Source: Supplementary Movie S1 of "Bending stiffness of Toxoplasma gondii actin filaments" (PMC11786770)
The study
The authors polymerize purified actin from the parasite Toxoplasma gondii (TgAct1) in vitro, put the filaments on glass, and measure their bending persistence length and length distribution from fluorescence images, with vertebrate skeletal muscle actin as the control.

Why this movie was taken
It is a check on the imaging method. There are no cells, only purified untagged TgAct1 filaments on a blocked coverslip coated with NEM-treated (inactivated) skeletal muscle myosin, used at a higher concentration than in the authors' earlier work. According to the methods, filaments are made visible with a fluorescent actin chromobody (CB-EmFP, 50 nM) added after attachment, and imaged by epifluorescence. Single grayscale panel; bright lines are filaments. The buffer contains 50 mM KCl and 2 mM MgCl2, at 37 °C. One image per second for 30 s, played back at 10x. Image width 54 µm (probably the square image without the black side bars). No clock or scale bar is seen in the first and last frames.

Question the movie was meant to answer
How do the position, shape and length of surface-attached TgAct1 filaments behave over the recording?

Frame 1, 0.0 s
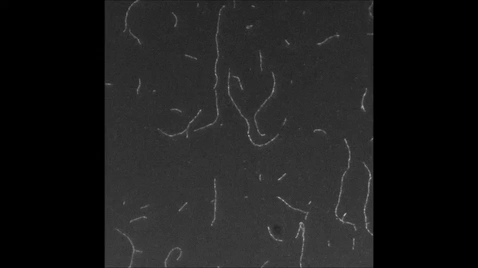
Actin from the parasite Toxoplasma, TgAct1, has assembled here from purified monomers into filaments, each a helical polymer whose ends can gain or lose subunits. In the parasite, such filaments work with myosins in gliding motility and organelle transport. Here the NEM-inactivated myosin should act as a tether, holding filaments without walking along them, while the chromobody binds along their sides and makes the untagged actin visible. A filament in solution bends continually under thermal forces, and its persistence length describes how well it resists. Measuring that from surface images requires each filament to keep the contour it had when it settled, and measuring length requires that it not shrink, grow or break. The recording tests both.

At the start, the filaments are well separated and vary widely in length, from pieces of about half a micrometre or less to one contour approaching 30 µm. That contour may be two filaments lying end to end: partway along, its signal dips and its path steps sideways by roughly 0.3 to 0.4 µm, leaving about 18 µm on one side and 12 µm on the other. Long filaments curve gently, but a few turn sharply, including a tight hairpin, which probably records bending or pinning during attachment rather than thermal flexibility alone. The T- and Y-shaped junctions are probably overlaps or contacts, since no branching protein was added. Other small gaps could be breaks, abutting filaments or patchy chromobody binding. One frame cannot show whether the filaments are immobile.

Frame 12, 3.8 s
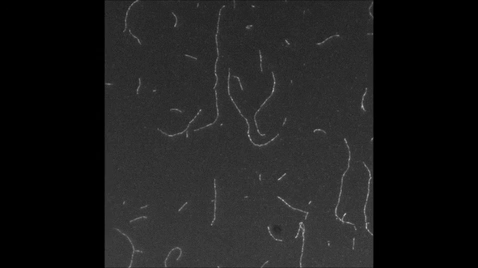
The TgAct1 filaments are held firmly to the surface: over almost four seconds, long filaments keep their bends and the tight hairpin, and their ends show no clear advance or retreat. The roughly 1 µm pieces are telling too, because free actin that short would drift and rotate by a micrometre or more in this time, yet they keep their place and orientation. The inactivated myosin is therefore probably binding at many points along each filament, without the sliding that active motors would cause.

No filament visibly breaks, and the gaps do not widen, so any breaks were there from the start. Brightness along the filaments fluctuates slightly, including where a short stub meets a curved filament, probably from noise or chromobody exchange rather than actin loss. Length is less strictly tested: at about 2.7 nm per subunit, losing a few subunits per second would still be below optical resolution.

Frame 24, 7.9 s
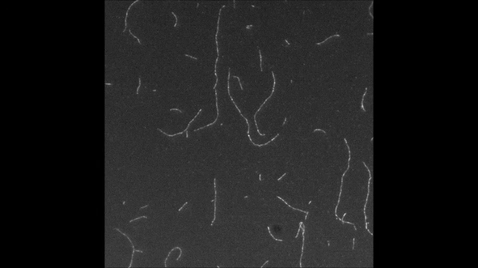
The TgAct1 filaments remain pinned in place, with no visible sliding, reshaping, breakage or change in length through about 8 s. Their ends add to the evidence for tethering. With a stiffness like that of muscle actin (persistence length about 10 µm), a loose 2 µm end should swing by roughly half a micrometre, easily visible here and fast enough to differ from one image to the next. Instead, the tips of the long filaments and the hook of the hairpin stay still, so the inactivated myosin probably holds them close to their ends. The small kinks midway along the longest contour also persist. The gentler ones fit bends that attachment froze in, but the sharpest, where the signal dips and the path steps sideways, is more likely the meeting point of two filaments tethered end to end.

The limit on length change is now tighter: gain or loss faster than roughly ten subunits per second at an end should have become visible, while slower exchange could still go unseen. The beaded chromobody signal varies slightly without any lasting new gap.

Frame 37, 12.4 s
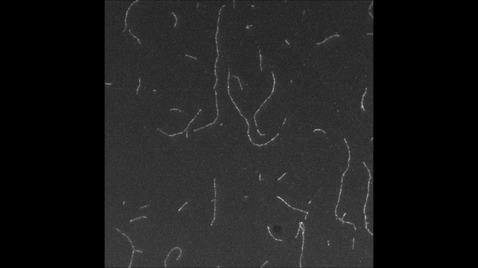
The TgAct1 filaments stay tethered through 12 s, with no visible sliding, bending or breakage. Their ends also argue against fast treadmilling, in which a filament keeps its length by adding subunits at one end while losing them at the other. Treadmilling would move both ends of a fixed contour in the same direction, but the isolated short filaments neither creep along their axes nor change length. This stillness is striking. In earlier work on sparsely tethered TgAct1 at 37 °C, also seen with the chromobody, subunits left at about 15 per second from the barbed end and 11 per second from the pointed end (PMC10902351). Without free monomer, those rates would have removed roughly 0.9 µm from each filament by now, nearly all of a 1 µm piece. Free monomer could balance the barbed end, but in that work the pointed end kept shrinking even with monomer present. Here a net shift above about six subunits per second should be detectable at either end, so something in this preparation probably slows turnover. The denser inactivated myosin is a candidate, but this movie cannot test that.

The short piece lying in line with the tip of the large U-shaped filament keeps its place across the gap, so it is probably a fragment tethered separately, though poorly labelled actin could still bridge them.

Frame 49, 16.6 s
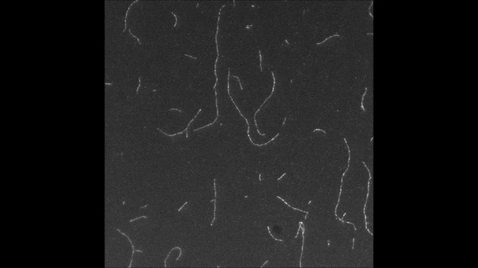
The TgAct1 filaments stay locked to the surface through about 17 s, with no visible sliding, reshaping, breakage or joining. Even closely spaced ends, such as the U-shaped filament's tip and the short piece beyond it, neither anneal nor separate, and the stubs at junctions keep their angles. The inactivated myosin therefore probably anchors neighbouring pieces independently. A net end shift above roughly four to five subunits per second should now be detectable. A small faint spot with a hazy tail has just appeared on bare surface near the field's edge, where nothing lay one second earlier. It may be an unattached actin piece or chromobody clump passing close to the surface.

The filaments' stability means the contours can be measured without motion blur, but it does not show that they represent free-solution bending. A filament might flatten and relax as it lands, or be trapped tether by tether in a distorted shape, and those histories would give different apparent persistence lengths. The unchanged hairpin and kinks fit trapping for some filaments, but their landing occurred before the recording. Small brightness changes still look like chromobody exchange, bleaching or noise rather than actin loss.

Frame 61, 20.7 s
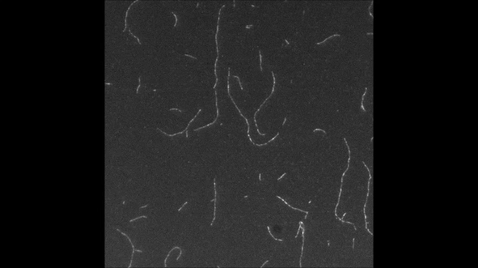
The TgAct1 filaments remain tethered, with no visible sliding, bending, breakage or net length change through about 21 s. Any steady end shift above about four subunits per second should now show.

The sharpest bends are the most demanding test. If the tight hairpin is one continuous filament with muscle-like stiffness, turning back within about 1 µm would store tens of kT. Thermal motion alone would rarely produce such a bend, and a loosely held one should spring open or snap. It does neither, so either several inactivated myosins probably share the load, or the apex is already broken or is a contact between two filaments. Including such shapes could make TgAct1 seem too flexible.

Some of the smallest pieces look slightly fainter, but they stay in place and the longer filaments keep their ends. That fits chromobody bleaching, unbinding or noise better than depolymerization, though submicrometre pieces are too small to judge reliably.

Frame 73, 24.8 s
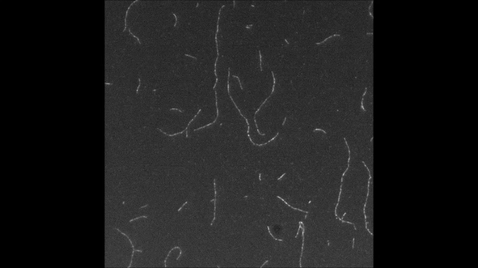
The TgAct1 filaments remain pinned, with no visible sliding, bending or clear length change through about 25 s. A few faint tips look slightly shorter, but the difference is within the flicker of the beaded chromobody signal, so it is not good evidence of subunit loss. A steady end shift above roughly three to four subunits per second should now show.

The signal thins where one filament meets a short stub at a sharp corner, yet both pieces keep their positions and angles. Chromobody unbinding, bleaching or noise probably explains this, and the corner may be two filaments touching. A small break is also possible, because the tethering that prevents motion would stop severed ends from recoiling or drifting apart. The earlier notes' lack of visible breakage therefore rules out separation of pieces better than it rules out severing. An unseen cut would make one contour count as a single long filament, inflating the measured length.

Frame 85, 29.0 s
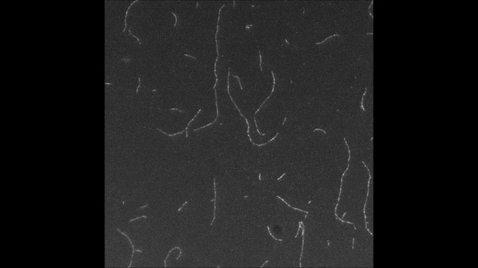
The attached TgAct1 filaments stay pinned near the end of the recording, while something unattached drifts past them, far more clearly than the faint spot seen briefly at 16.6 s. It first appears beside the curved filament near the corner of the field as a compact spot, almost as sharp as the attached pieces, so it was then close to the surface. Over about two seconds it moves nearly 5 µm and, after changing direction, about 4.5 µm more, blurring as it goes. The turn fits Brownian motion better than steady flow. That speed, and a total signal close to that of an attached piece about 1 µm long, suit a free actin piece of about 1 µm or less, though a chromobody aggregate is possible. Its later elongated smear could be its own length or its motion during the exposure. It supports the earlier estimate that untethered short filaments would move visibly, and so strengthens the case that the stationary pieces nearby are held by inactivated myosin.

No attached filament visibly slides, bends or clearly changes length. Any steady end shift above roughly three subunits per second should have shown over 29 s. Some segments look dimmer but keep their contours, probably through chromobody bleaching or unbinding. Position and shape are therefore stable enough to measure, although slow turnover and unseen cuts remain untested.

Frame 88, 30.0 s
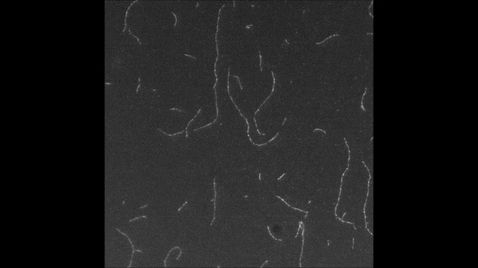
The drifting object leaves the focal plane while the attached TgAct1 filaments stay where they were. In one second its smear fades to a barely detectable haze roughly 2 µm away, while neighbouring short pieces keep their brightness. The haze is broader, and its total signal is nearly the same as before, so the light has spread out rather than been lost. Bleaching or disassembly would not do that, so it most likely diffused upward into solution. It was not captured by the inactivated myosin, although it was nearly in focus when it first appeared. It may have stayed just out of reach of the coated surface, or touched without binding; whether it is actin remains a guess.

The long contour's kinks, the junction stub and the isolated short pieces all hold their positions and angles, and differences at faint tips are no larger than the usual chromobody flicker. Over 30 s, then, tethering keeps position, shape and visible length stable enough to measure without motion blur. The movie cannot show whether those contours equilibrated as they landed, which is what decides how faithfully they report TgAct1's stiffness, and subunit exchange below a few per second could still go unseen.

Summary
Purified Toxoplasma actin, TgAct1, formed filaments that the inactivated myosin probably holds at many points along their length, without walking along them. Bound chromobody makes the untagged actin visible. From 0 to 30 s, pieces ranging from about half a micrometre or less to a contour of nearly 30 µm, which may be two filaments end to end, kept their positions, curves and visible lengths. The hairpin, the long contour's kinks and the angles at junctions persisted, and no pieces visibly separated or joined. Loose ends should have swung visibly and free short pieces should have drifted, so tethering reaches even the tips and fragments. The signal along filaments flickered, and many dimmed modestly late on while their outer ends stayed put, probably through chromobody exchange, bleaching or noise rather than actin loss. A faint spot appeared briefly at 16.6 s. From about 27 s an unattached object, possibly a short actin piece, appeared nearly in focus, wandered past the curved filament, and by 30 s had blurred almost to nothing. Its motion contrasts with the stillness of attached pieces nearby, and this supports tethering.

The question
Surface-attached TgAct1 filaments keep their position, shape and visible length for 30 s. The movie answers this clearly for position and shape: the hairpin, kinks and short pieces match at 0.0, 7.9, 16.6, 24.8 and 30.0 s, apart from a slight shared shift of about 0.1 µm that is probably stage drift. It answers partly for length. Steady end shifts above roughly three subunits per second should have shown, but slower exchange, or a cut whose ends stay tethered, could not. That limit is well below the loss rates reported for sparsely tethered TgAct1, about 11 and 15 subunits per second at the pointed and barbed ends without free monomer (PMC10902351), which would have removed about 0.9 and 1.3 µm in 30 s. Turnover is therefore probably suppressed here, perhaps by the denser myosin, though the movie does not show the cause; varying myosin density would test it. The contours can be measured without motion blur. Whether they relaxed as they landed, and so report true stiffness, was decided before 0.0 s.

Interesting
First, several filaments carry short side stubs throughout, although no branching protein was added. They are probably crossings or contacts made at landing (moderate confidence), but side-bound fragments are possible. Filming landing, and varying filament density, would separate these.

Second, the U-shaped filament's tip and the piece beyond it lie on one smooth path across a gap. This suggests breakage during or after landing, which would shorten measured lengths (moderate confidence), though poor labelling could hide a bridge. Directly labelled actin or electron microscopy could show whether actin spans the gap.

Third, the longest contour has fixed, micrometre-scale kinks, while others curve smoothly. At the sharpest, the signal dips and the path steps sideways by 0.3 to 0.4 µm, so two filaments of about 18 and 12 µm probably meet there (moderate confidence); counting them as one would overstate length and flexibility. The gentler kinks may record uneven tethering that trapped the filament out of equilibrium (low to moderate confidence), with lattice defects as an alternative. Varying myosin density, and comparing the contours with muscle actin and with freely fluctuating filaments, would test this.

